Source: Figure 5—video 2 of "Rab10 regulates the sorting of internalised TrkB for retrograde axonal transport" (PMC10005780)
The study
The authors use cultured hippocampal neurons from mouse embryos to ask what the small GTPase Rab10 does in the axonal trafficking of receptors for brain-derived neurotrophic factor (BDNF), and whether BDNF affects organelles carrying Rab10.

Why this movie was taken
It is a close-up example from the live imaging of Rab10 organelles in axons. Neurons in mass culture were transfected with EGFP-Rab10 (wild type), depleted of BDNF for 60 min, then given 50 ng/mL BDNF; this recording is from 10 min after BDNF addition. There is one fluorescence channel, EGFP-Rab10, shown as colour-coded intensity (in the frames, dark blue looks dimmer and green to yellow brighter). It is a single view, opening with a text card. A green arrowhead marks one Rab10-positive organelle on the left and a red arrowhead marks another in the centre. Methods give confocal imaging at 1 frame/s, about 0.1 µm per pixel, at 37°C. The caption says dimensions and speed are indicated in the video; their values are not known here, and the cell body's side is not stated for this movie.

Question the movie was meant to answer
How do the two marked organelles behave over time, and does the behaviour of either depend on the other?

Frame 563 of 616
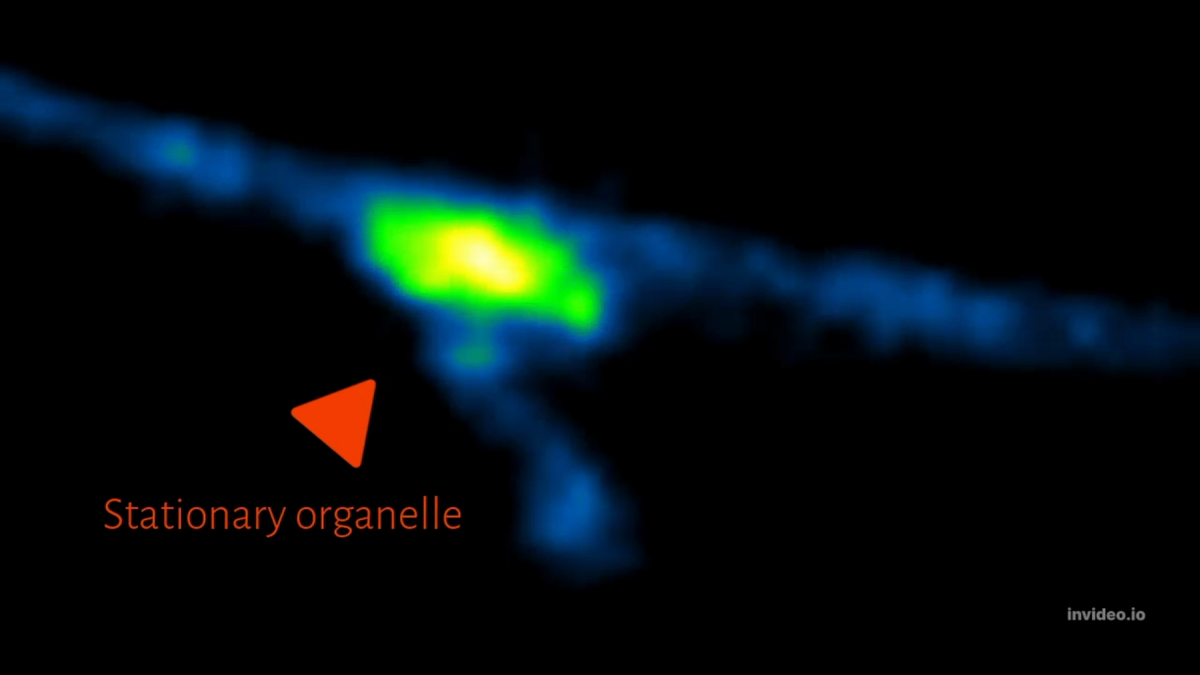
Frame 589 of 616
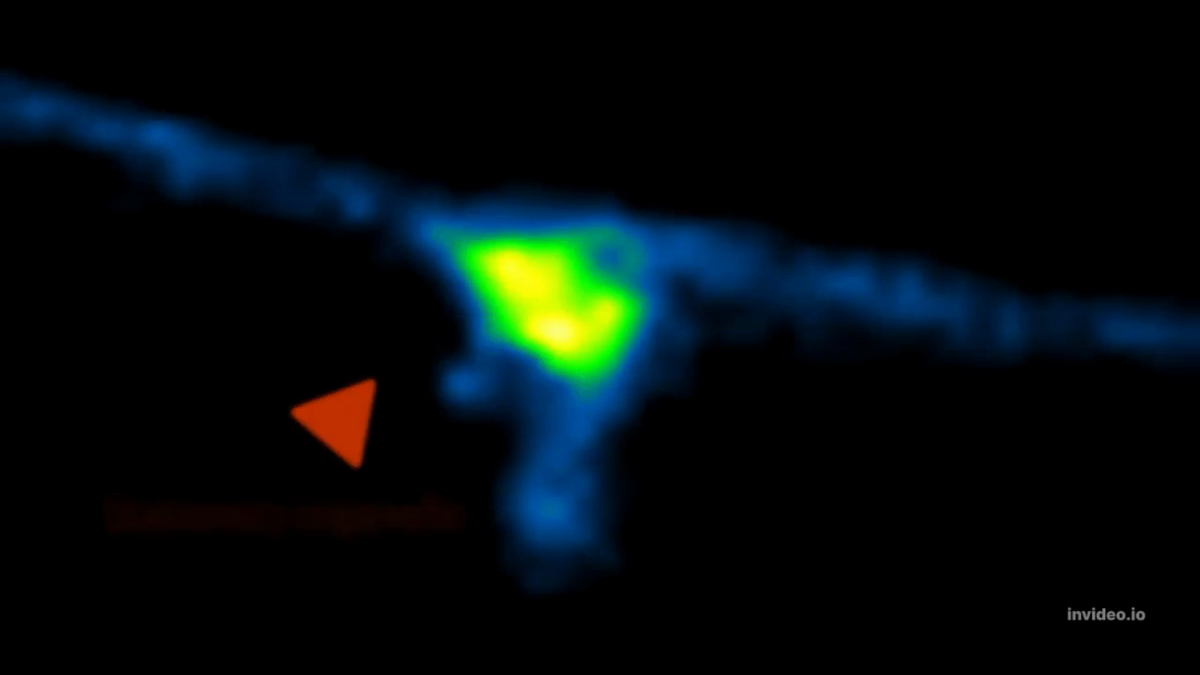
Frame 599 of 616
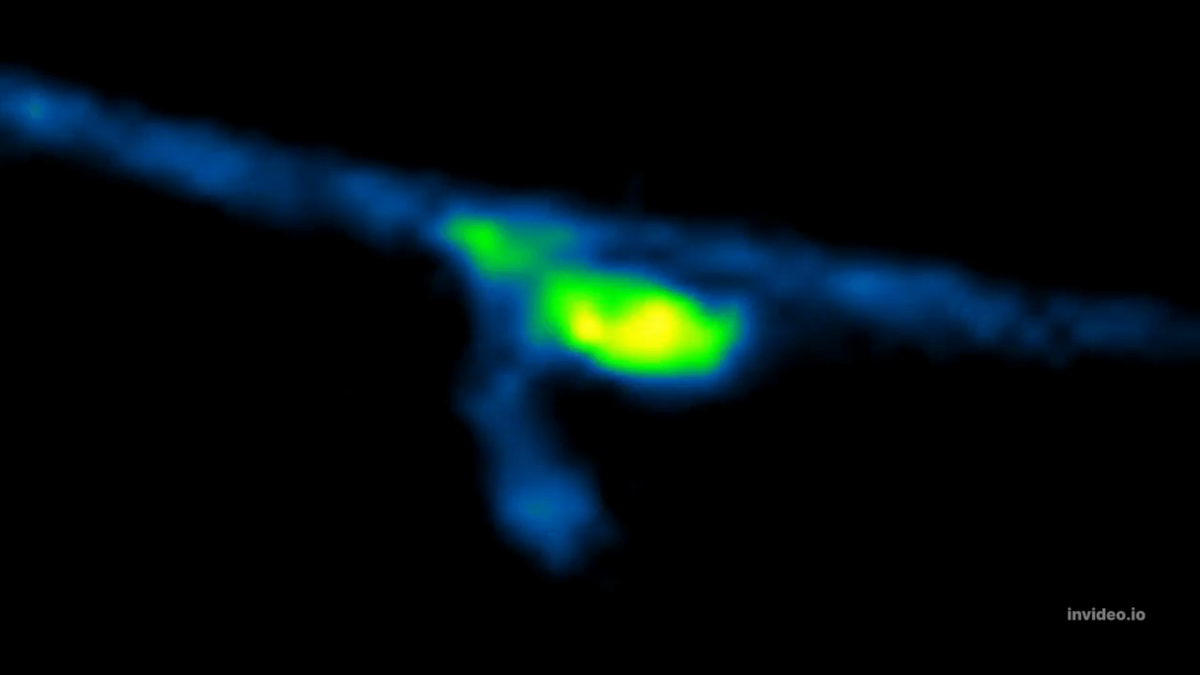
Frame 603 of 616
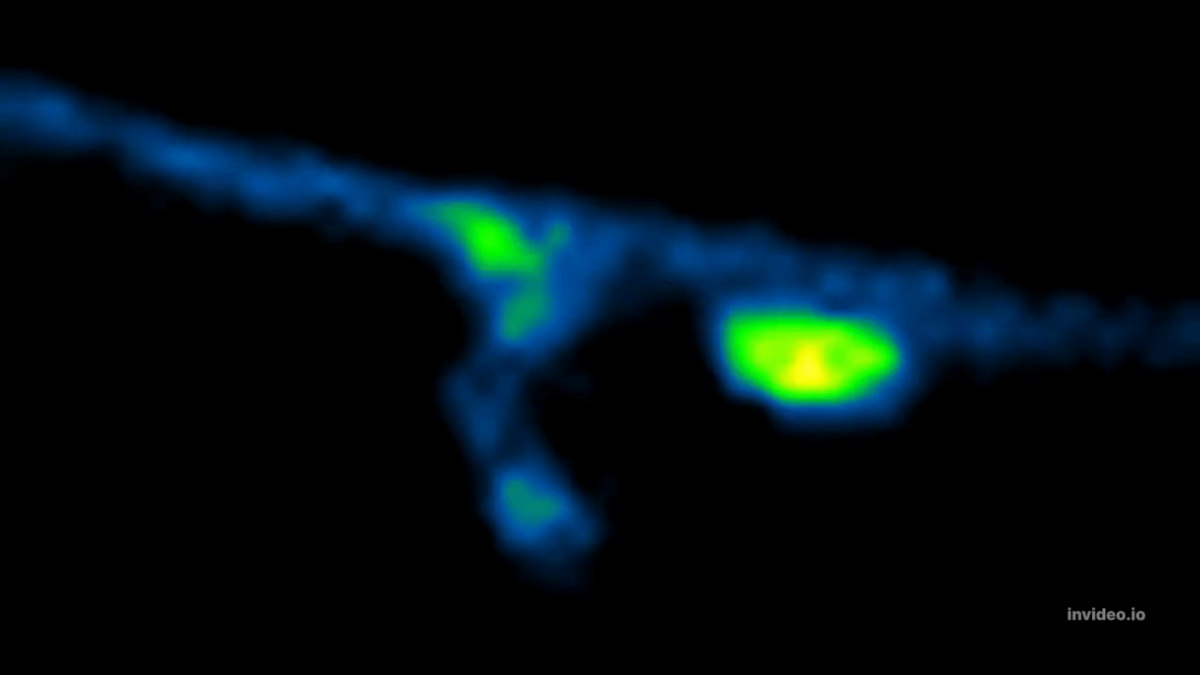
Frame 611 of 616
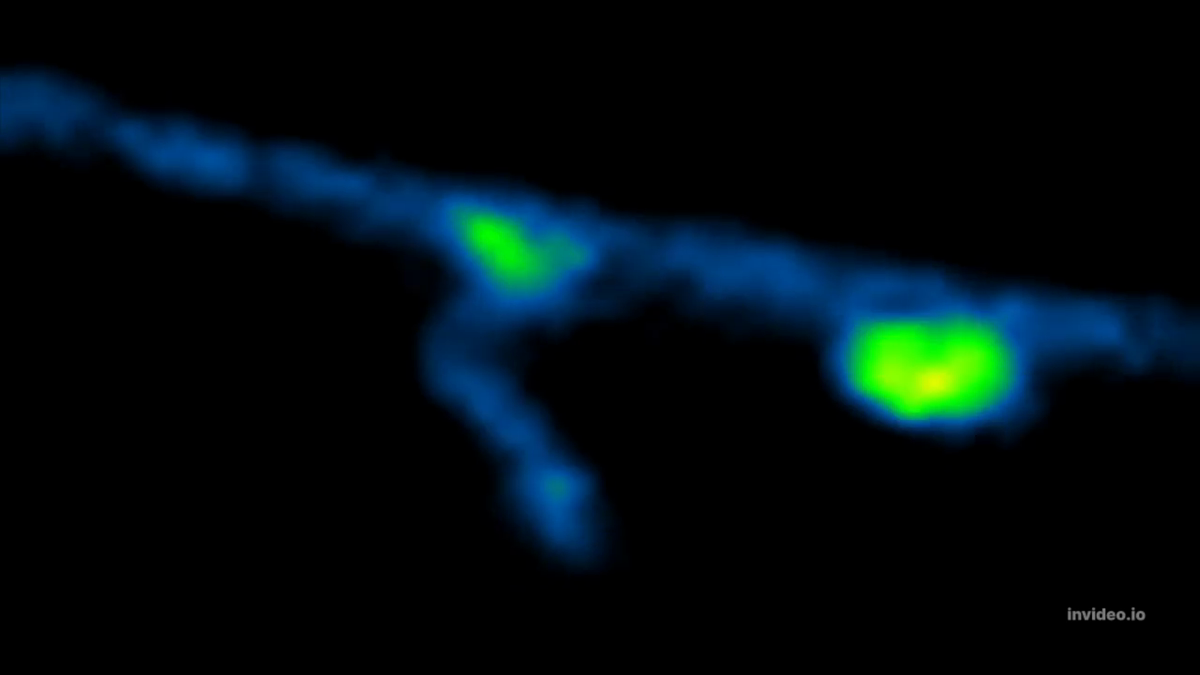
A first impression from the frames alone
The large organelle seems to probe the branch with a front lobe, then withdraws and continues along the shaft. Seen: at 564 the front of the joined mass tilts toward the branch side. At 581 it tapers into a thin Rab10-positive extension that runs into the stalk, and at 589 the mass has swung so that its bright end faces the stalk. By 598 it is compact again and lies along the shaft. Inference: motors on one large cargo may engage microtubules in both the branch and the shaft, so the long pause at the junction would be an unresolved choice of track and need not be a response to the marked stationary organelle. Cargo pausing at branch points is known. A micrometre-scale organelle extending into one arm and retracting before taking the other would be a rarely resolved view of routing. It would also give an explanation for the slowing that does not need organelle-organelle influence.

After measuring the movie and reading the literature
Moving side-branch meets a passing axonal organelle
In one event, a large Rab10-labelled organelle stretched and nearly stopped at a small side process of an axon and a thin bright strand briefly joined the two, but the process had itself bent toward the organelle first, so the movie does not show the organelle testing the side route and backing out.

The test that would decide this, a membrane and microtubule label at many branch crossings, cannot be run here. What follows rests on one organelle passing one side process once.

A large Rab10-positive organelle, about 1.4 by 0.85 µm, travels left to right along a thin axon and meets a junction where a short side process leaves the shaft. The first reader saw it push a lobe into that process, withdraw and move on, and suggested its motors were choosing between tracks. The shapes are mostly there; the story linking them is not supported.

The organelle nearly stops for about 50 s (0.6 µm between 535 and 583), joined to signal already present there. Around 555-565 it stretches and its lower-right corner points off the shaft. In both frames measured, 561 and 563, that corner is 0.7-0.9 µm to the right of the stalk, so it is not in the side process, and the rear end stretches equally.

Next the side process bends. Its middle lay within x=3.64-4.13 µm in 81 of 81 earlier sampled frames and at 5.1-5.3 in 9 of 9 frames from 575 to 591, returning to 4.4 by 597. It was still dim on arrival and brightened afterwards. Peak brightness was no greater than the stalk had reached alone, but the median was about double (92 against 44-45), which counts against mere overlap. A faint left stub also remained, so a second strand is possible.

A clear withdrawal is not seen. The core shifts back about 0.2 µm by 581 while the strand forms, then advances at each sampled step from 583 to 593. At its deepest the lower edge is 0.15-0.2 µm below the exit path, close to the resolution limit. An earlier lingering of about 115 s near the left edge suggests stalls are not special to this branch, but the frame cuts that view, and front extensions there were brief.

Best explanation, a little better than even: partial merging and stalling at a junction while a mobile, filopodium-like process passes under the organelle. Side processes in video 1 also change shape. A push or tether is the main alternative, because the bending exceeds the earlier range and reverses as the organelle leaves. Cause is untested.

The paper describes the partial merging, not the side process (Figure 5 and its supplement). Pausing with elongation under opposing motors is the nearest printed result; two-filament choice is simulated, endosomes gather at branch points, and nascent branches can lack microtubules. What is left is one reversible bend. Interest is low unless it repeats.

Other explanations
1. Track choice with motors engaged in both arms (first reader), about 0.12. For: sustained stretch during the stall, thin strand in the stalk, sustained brightness, 0.2 µm backward shift while the strand forms. Against: no microtubule label; the first tip is not in the stalk; no clear withdrawal. A stall of about 115 s also occurred near the left edge (frames 381-487, about 4 µm away), though it is partly cut by the frame. Front extensions of 0.55-0.58 appeared there at 367 (during the text fade) and 481, but each was brief, and 481 is a single sampled frame (0.22 before, 0.23 after). Extensions over 0.5 sustained across several frames were seen only at the junction. This control is therefore weak.
2. Mechanical coupling: the bulging organelle or a tether pulls the stalk sideways, about 0.20. For: displacement outside 81 of 81 earlier frames, reversible. Against: the distal bleb shifts first (4.66 at 557, 5.05 at 563), although the bleb had ranged to 5.11 earlier, so that shift alone is ordinary.
3. The stretched material is the marked stationary organelle (the authors' partial merging) as sole cause, about 0.10. For: the spot at y=3.2 fades over 551-559 as the stretch appears. Against: display totals are uncalibrated and fall steadily.
4. Focus/display artefact alone, about 0.03: only 595 is clearly affected.

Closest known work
Nearest: PMC4071412 (opened, review), citing early endosomes in Dictyostelium and HeLa that pause and intermittently elongate as if under opposing forces before reversing. Same: pause with elongation. Different: no branch, ends in reversal. Left as new: only the reversible bending of a side process during the stall, one event.
PMC10005780 (opened, source): same movie, read as partial merging; side process not discussed.
PMC3573032 (opened): simulated cargo with motors on two crossing filaments, including stuck cargo. Same idea of track choice; no deformation, no axon.
PMC8916118 (opened): cryo-ET; premature branches are actin filopodia without microtubules and branch points concentrate organelles. Static.
PMC9596160 (opened): Rab5 vesicles accumulate at zebrafish axon branch points. No single-organelle shape.
PMC7563147 (opened, review): axonal actomyosin tension and transport efficiency. No branch event.
PMC12459091 (abstract only): opposing adaptors on lysosomal tubules. Different setting.

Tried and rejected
Near-duplicate frames only at 427, 433, 475, 503; none in 549-603. Shaft drift under 0.1 µm over 547-607 cannot give the stalk shift. The first tracking script crashed partway and was redone. One-sided front extension as evidence of probing: rejected because the rear extends equally. Strand brightness as proof of organelle membrane: not decisive, since peak values overlap earlier ones although the median is doubled. The left-edge stall as a clean unbranched control: too weak, because the organelle is cut by the frame. Total-signal bookkeeping for absorption: not usable on an uncalibrated display. Front-extension values after 597 (0.2-0.93) are noisy as the core dims and were not interpreted. Literature search covers titles and abstracts only, so absence is weak evidence.

